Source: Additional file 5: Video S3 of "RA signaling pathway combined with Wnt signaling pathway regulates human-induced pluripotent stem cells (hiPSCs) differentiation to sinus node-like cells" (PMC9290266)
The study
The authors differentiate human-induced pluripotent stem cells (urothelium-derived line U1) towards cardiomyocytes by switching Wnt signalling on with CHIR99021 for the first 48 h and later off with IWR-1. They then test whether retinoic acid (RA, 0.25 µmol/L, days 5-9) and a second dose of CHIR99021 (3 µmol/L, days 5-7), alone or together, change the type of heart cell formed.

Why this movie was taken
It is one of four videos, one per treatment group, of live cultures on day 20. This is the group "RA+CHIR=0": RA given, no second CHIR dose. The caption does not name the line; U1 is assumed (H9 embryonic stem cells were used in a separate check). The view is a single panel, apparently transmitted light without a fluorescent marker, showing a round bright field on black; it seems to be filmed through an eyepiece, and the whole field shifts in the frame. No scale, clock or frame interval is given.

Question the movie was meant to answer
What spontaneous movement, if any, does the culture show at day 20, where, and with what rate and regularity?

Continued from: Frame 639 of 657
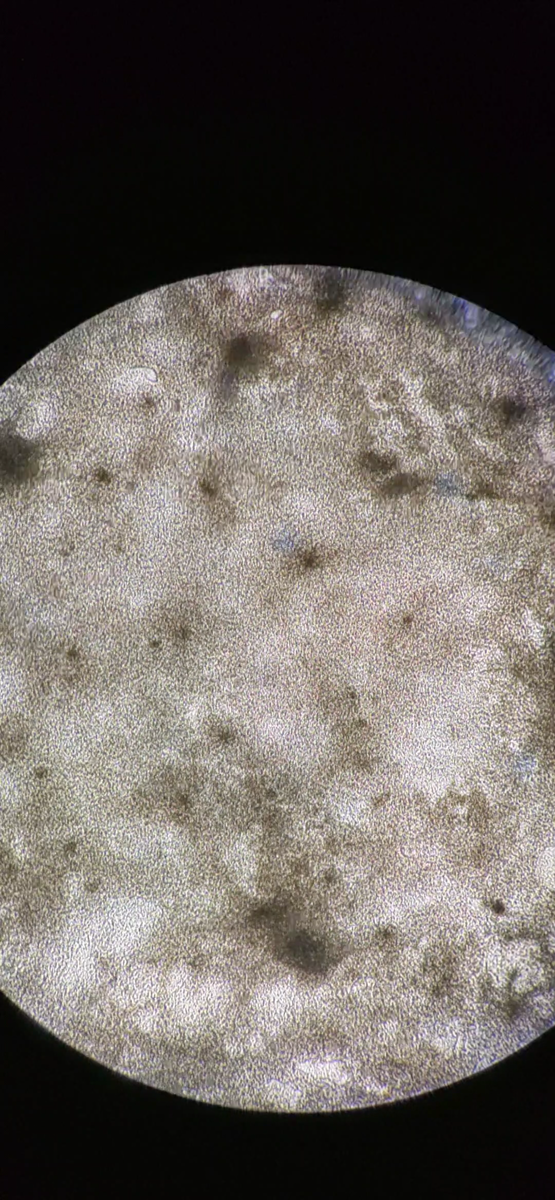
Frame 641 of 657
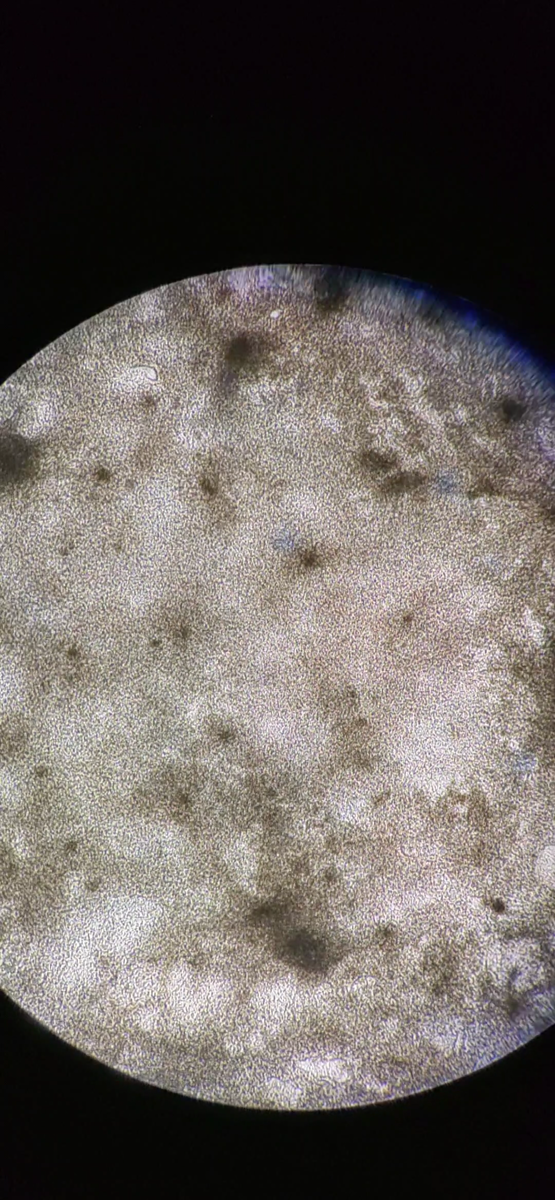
The outer arm of the contraction wave is crossing the upper culture in this short step. The tissue around the paired clumps and the ridged area, and the dense clump at the far-side rim, moves relative to its surroundings, while the rim patch and the upper side of the large lower clump, which twitched several frames ago, are nearly at rest. The muscle is thus in the late part of its cycle, with the leading regions relaxed and the last ones still being pulled.

This is the same order as in earlier beats, so the step adds no new rate. The blur and recovery of the lower paired clump and the darkening along the nearby rim come from camera and eyepiece movement, which now begins to mix with the tissue motion near that edge.

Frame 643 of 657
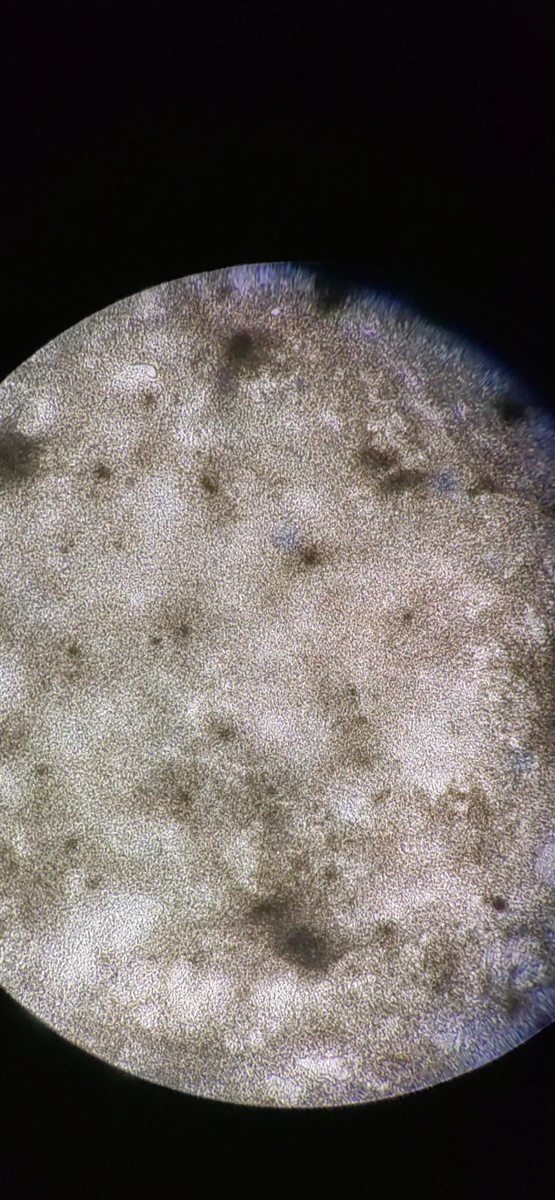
The wave is on the weak return part of its circuit. The tissue near the branched structure by the lower rim moves slightly against the field, as it did late in earlier cycles, and the upper clump still shows a little residual motion; the upper side of the large lower clump and the far side are quiet. Excitation is probably passing below and behind the clump toward the rim side, where the next beat should be set off.

The reading is less certain than before, because the whole image shifts by more than the tissue does and the shadow along the rim distorts the edge. The dense clump nearest the rim fades into that shadow, which is loss of eyepiece alignment and not tissue movement.

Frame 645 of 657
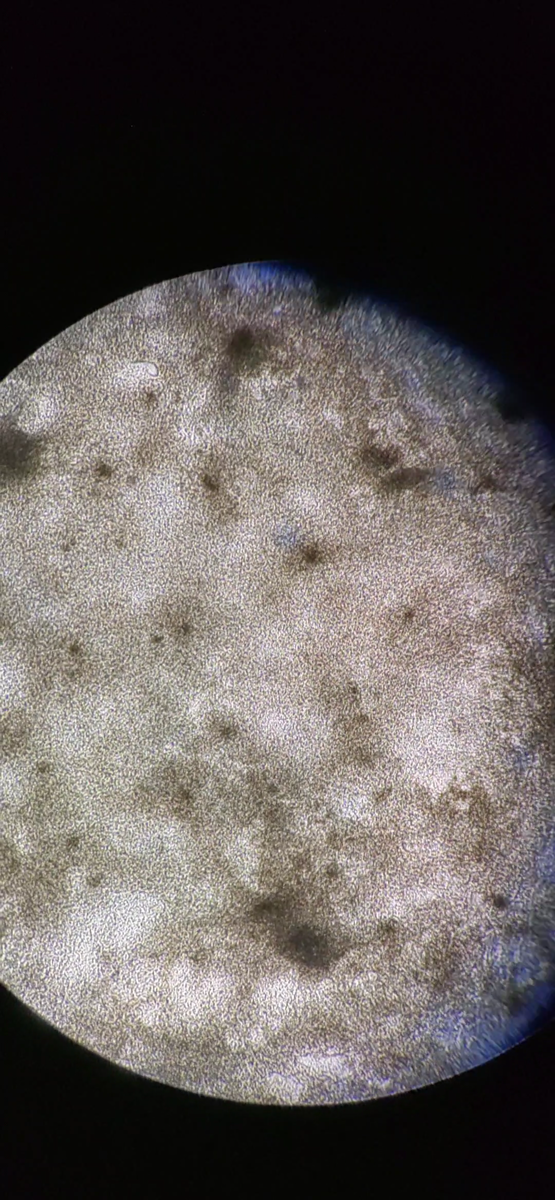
The lower rim side of the layer is the part that moves now. The tissue near the branched structure and then that beside the small compact clump shifts against the rest of the field, while the middle, the far side and the upper side of the large lower clump are at rest. In earlier beats the same places moved just before the rim patch twitched, so this is probably the last leg of the circuit, with cells there being re-excited by the returning wave.

The shadow spreading down the rim distorts this same region and the camera is moving, so part of the shift may be optical. The order fits the rhythm of earlier beats, but this step alone could not establish a contraction.

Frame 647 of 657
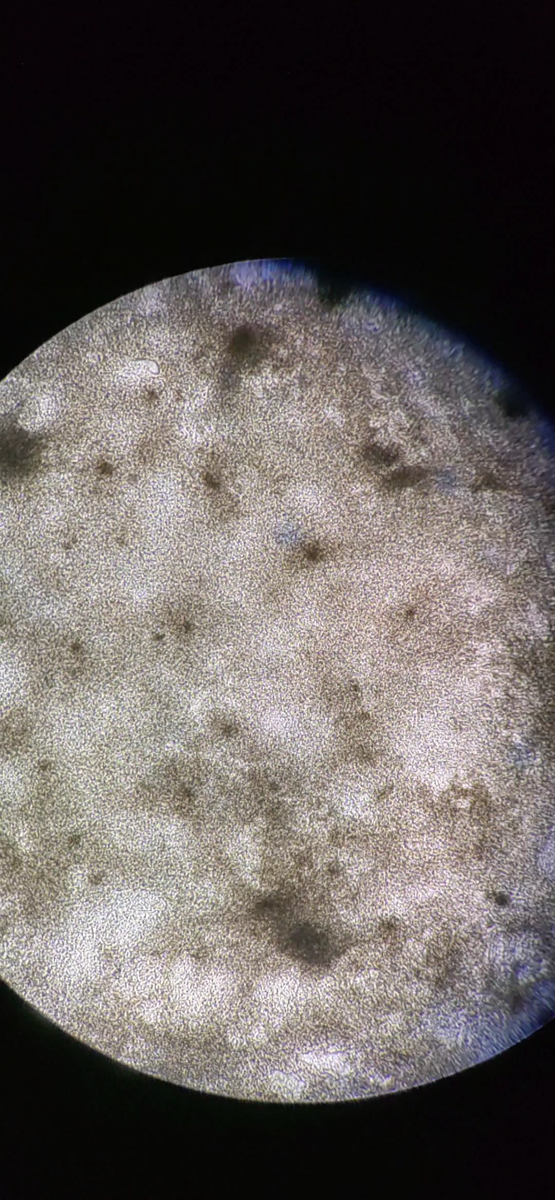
The layer is near the quietest point of its cycle. Most of the tissue, from the upper side of the large lower clump to the middle and far side, is relaxed, and only a slight motion remains beside the compact clump and the branched structure. In earlier cycles this lull came just before the rim patch twitched, when the wave was crossing its weakest stretch.

The paired clumps, the small clumps and the large lower clump shift together with the field edge, so that shared movement is the camera's, and it is larger than anything the tissue does here. No contraction can be told from it in this step. Because the pause fits the steady spacing of earlier beats, it is better read as the diastolic part of the cycle than as loss of activity.

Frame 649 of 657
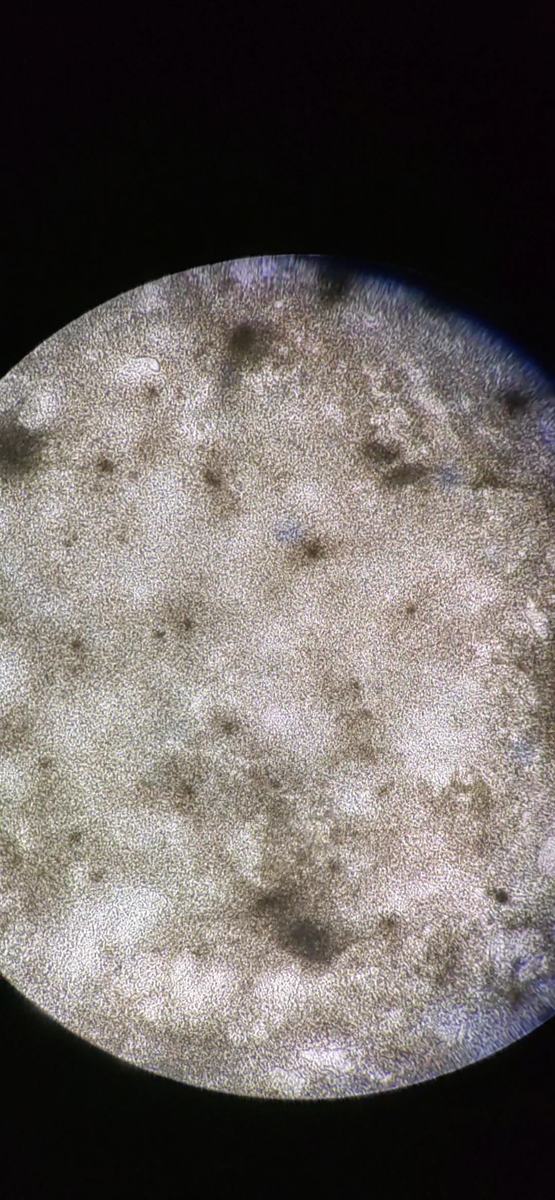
A new beat starts. The pale patch near the rim between the ridged area and the compact clump jerks against its surroundings, and the tissue beside the compact clump and on the upper side of the large lower clump begins to move with it, while the middle, the far side and the upper clump are still at rest. The sarcomeres there are shortening about one cycle, some 18 to 19 frames, after the previous twitch in the same place, so the rhythm has continued through the camera movement.

The dense clump nearest the rim comes out of the shadow in about its old place, which shows that eyepiece alignment hid it and that no tissue tore or detached. The paired clumps keep their spacing because the wave has not yet reached them.

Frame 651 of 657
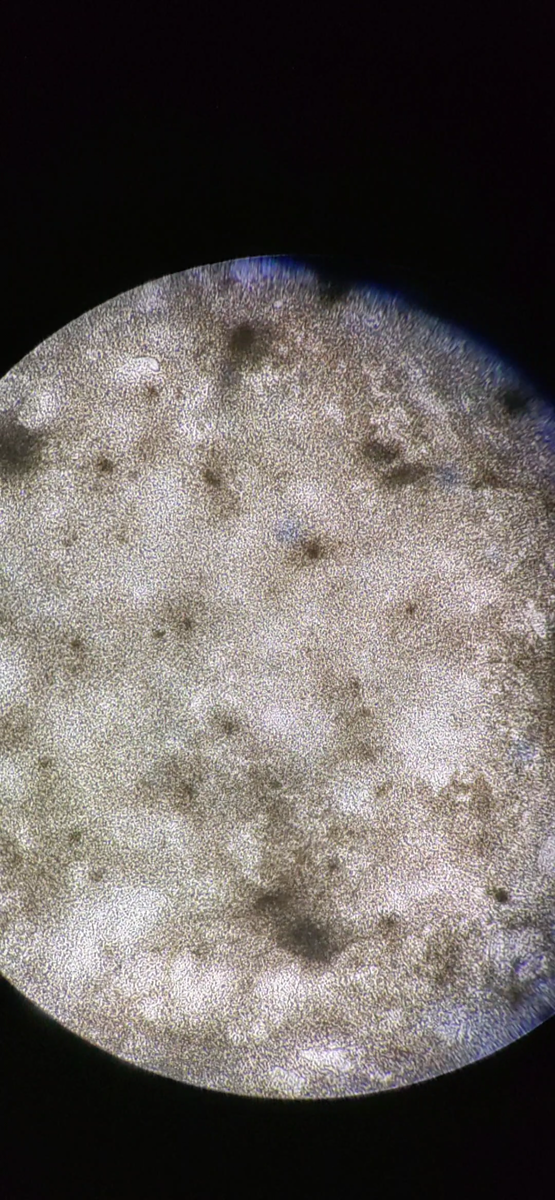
The contraction moves on from the rim patch. The tissue on the upper side of the large lower clump is now pulled as strongly as the patch itself, and the small dark clump toward the middle starts to shift, while the far side and the upper clump remain relaxed. The wave thus takes its usual direction around the large clump, with neighbouring cells excited a few hundredths of a second apart at ordinary video speed.

The camera is nearly still in this step, so the local movement stands out better. The paired clumps stay in place, being reached later in the cycle, and the shadow returning along the rim is eyepiece alignment. The step is too short to show recoil, but it catches the spread that a single pacemaking spot or a camera shift would not explain alone.

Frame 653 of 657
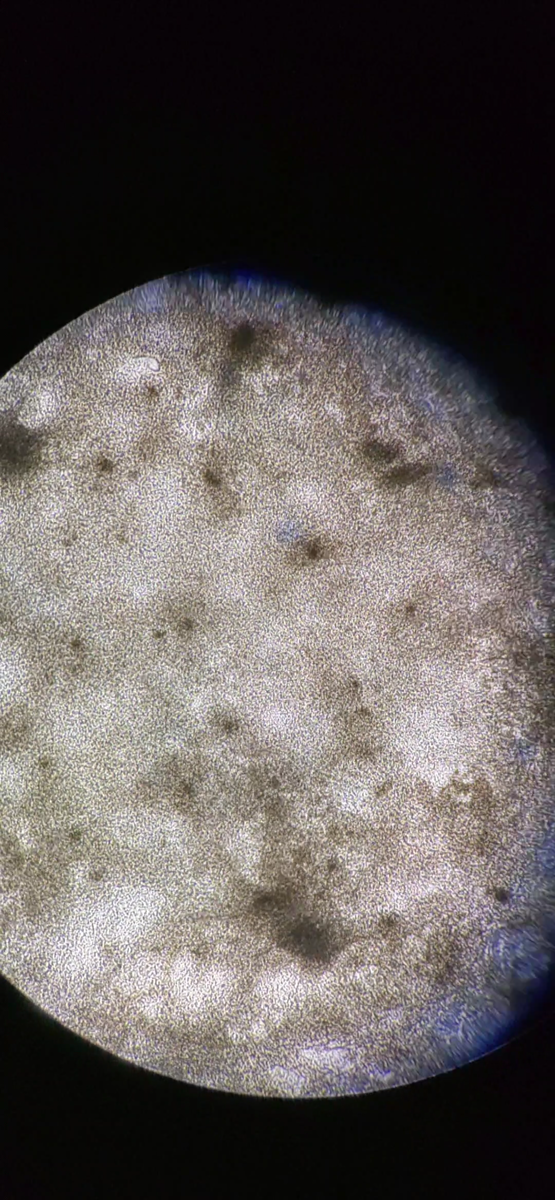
The rim patch recoils while the wave reaches the middle and far side of the layer. The patch shows its largest step of movement, as it did at this point of earlier beats, when its cells relax and the muscle beyond them pulls. The small dark clump toward the middle is drawn along, and the tissue farther across begins to shift. Contraction here and relaxation there in the same moment confirm a travelling wave, not a sheet that shortens all at once.

The shadow moves further in and smears the outer ridges and the lower rim side, so movement close to it is partly optical. The tissue farther across lies well away from the shadow, and its timing after the rim patch matches the earlier beats.

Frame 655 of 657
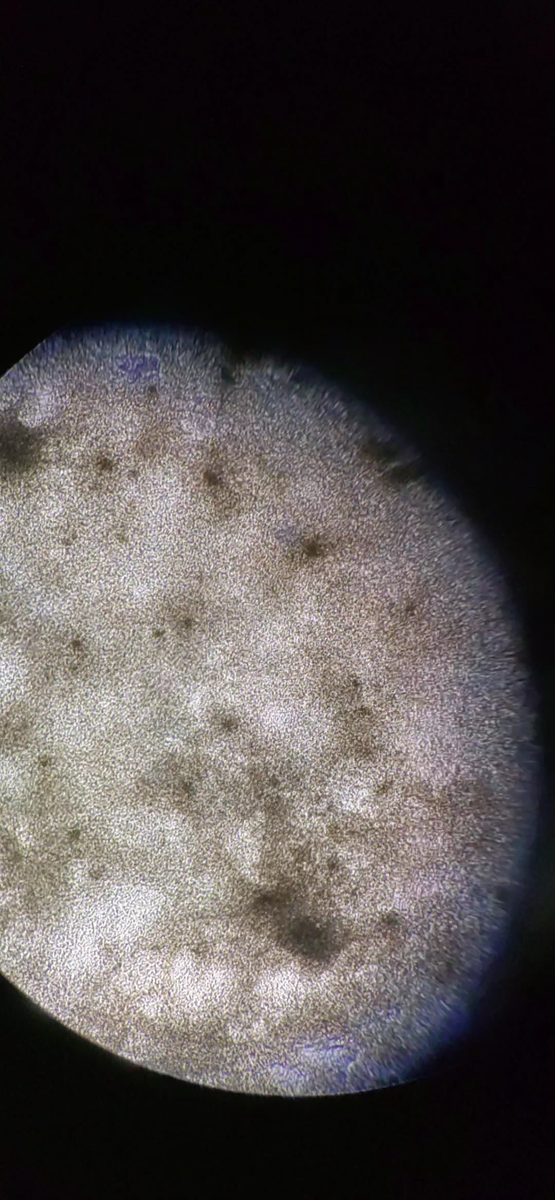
The wave is probably crossing the middle and far side of the layer, where the tissue around the small clumps still shifts against the rest of the visible field. This is the place and time expected from the preceding beats, about a third of a cycle after the rim patch. The large lower clump and the tissue on its far side hardly move.

The reading is weak, because the shadow now covers the upper clump and most of the ridged area and distorts everything near its edge, including the strongest beating patch. The paired clumps keep about the same place where they remain visible while their outlines smear, so this is eyepiece misalignment, not tissue pulling back from the rim. The upper part of the wave can no longer be followed.

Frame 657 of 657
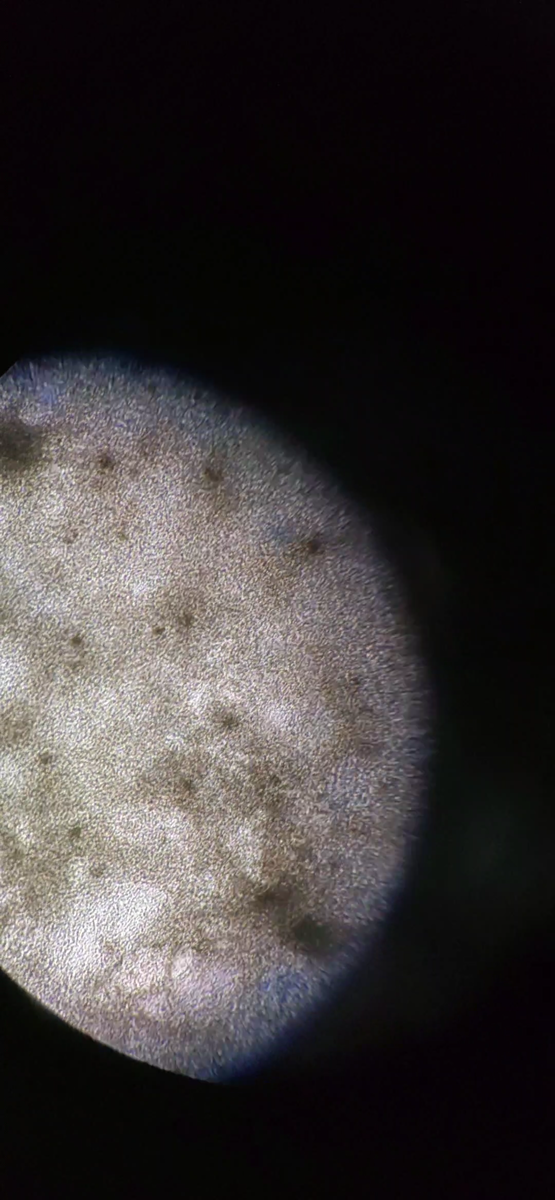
The beat can no longer be followed in this last step. The shadow hides the strongest patch, the ridged area and the compact clump, and the camera moves more than the tissue does; the far side, still visible, moves little. The paired clumps vanish under the shadow without dragging the tissue beside them, so the layer itself is not retracting.

The whole record, about twenty-two seconds at ordinary video speed, shows muscle that contracts spontaneously and regularly, once every 18.6 frames or about 97 times a minute. The pull is strongest near the rim between the ridged area and the compact clump, and it travels around the large lower clump and out over the whole layer. The wave returns to its start as the next beat begins, so the rhythm is probably maintained by re-entry around that spot. Whether retinoic acid gave atrial-like cells cannot be judged without markers or electrical recordings.

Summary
This culture, derived from pluripotent stem cells by Wnt activation, Wnt inhibition and retinoic acid, contains working, coupled heart muscle. Across the visible layer the tissue is pulled and recoils once every 18.6 frames. Calcium entry, store release and sarcomere shortening would make each twitch, and gap junctions would pass the excitation on; no marker or reporter shows these directly.

The movement is small: about a tenth of a percent of the field width in most places and nearly one percent in the strongest patch, near the rim between the ridged area and the compact clump. The layer does not contract all at once. A wave passes from this rim side over the upper side of the large lower clump, down its far side, below it past the branched structure, and back, while an outer arm reaches the paired clumps and the upper clump late in the cycle. Slow camera drift and a slight rotation, largest before frame 187, run beneath the beat. From about frame 641 camera movement and shadow interfere. A new beat is still visible at 647-653, but the last steps cannot be read.

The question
The movie answers it. The culture beats spontaneously throughout the readable record, over nearly the whole visible field. The mean interval is 18.6 frames (spread about 0.3, range 17.7 to 19.2), which at 30 frames per second, an assumed rate, is 0.62 s or about 97 beats per minute. About 34 successive beats show no pause, dropped beat or change of route. Where the excitation starts is less certain. The wave makes one full turn beside the large lower clump in exactly one beat, so it probably re-enters and has no separate starting point. The lower part of the loop moves faintly and only mechanics are seen, so a regular pacemaker with a one-way detour is not excluded.

The companion movies, assuming one common frame rate, suggest a slower rhythm without retinoic acid (periods of about 27 and 28 frames) and a faster one with retinoic acid plus CHIR99021 (about 17 frames). Tissue displacement was several times larger in the two cultures without retinoic acid. This is one dish per group, with unknown scale, and a re-entrant rate cannot be compared directly with a pacemaker rate.

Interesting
1. The contraction wave circles a spot beside the large lower clump. Atrial-like sheets made from human stem cells conduct slowly and can sustain rotors after rapid pacing (PMC5509676), and closed loops of stem-cell-derived muscle can start travelling waves by themselves and then beat faster than controls (PMC10850789). I am fairly confident of the circular mechanical pattern and less so of re-entry as its cause. Voltage or calcium mapping would test it, as would a timed extra stimulus: this should reset or stop a circuit, leaving a slower rhythm.

2. The clump may anchor the wave as non-conducting debris, dense matrix or piled-up cells. It persists and barely moves, but its nature is a guess. Viability dyes, troponin T, vimentin and connexin-43 staining, with optical sections, would show whether living muscle crosses it; cutting or removing it could show whether the circuit depends on it.

3. The pull differs several-fold between the rim patch and the rest, although the wave reaches both. Muscle density, alignment, attachment or layer thickness could explain this. Traction-force imaging combined with calcium recording would separate weak force from stiff surroundings. Atrial markers such as MLC2a and KCNA5, and action potential recordings, are still needed to link the rhythm to retinoic acid.

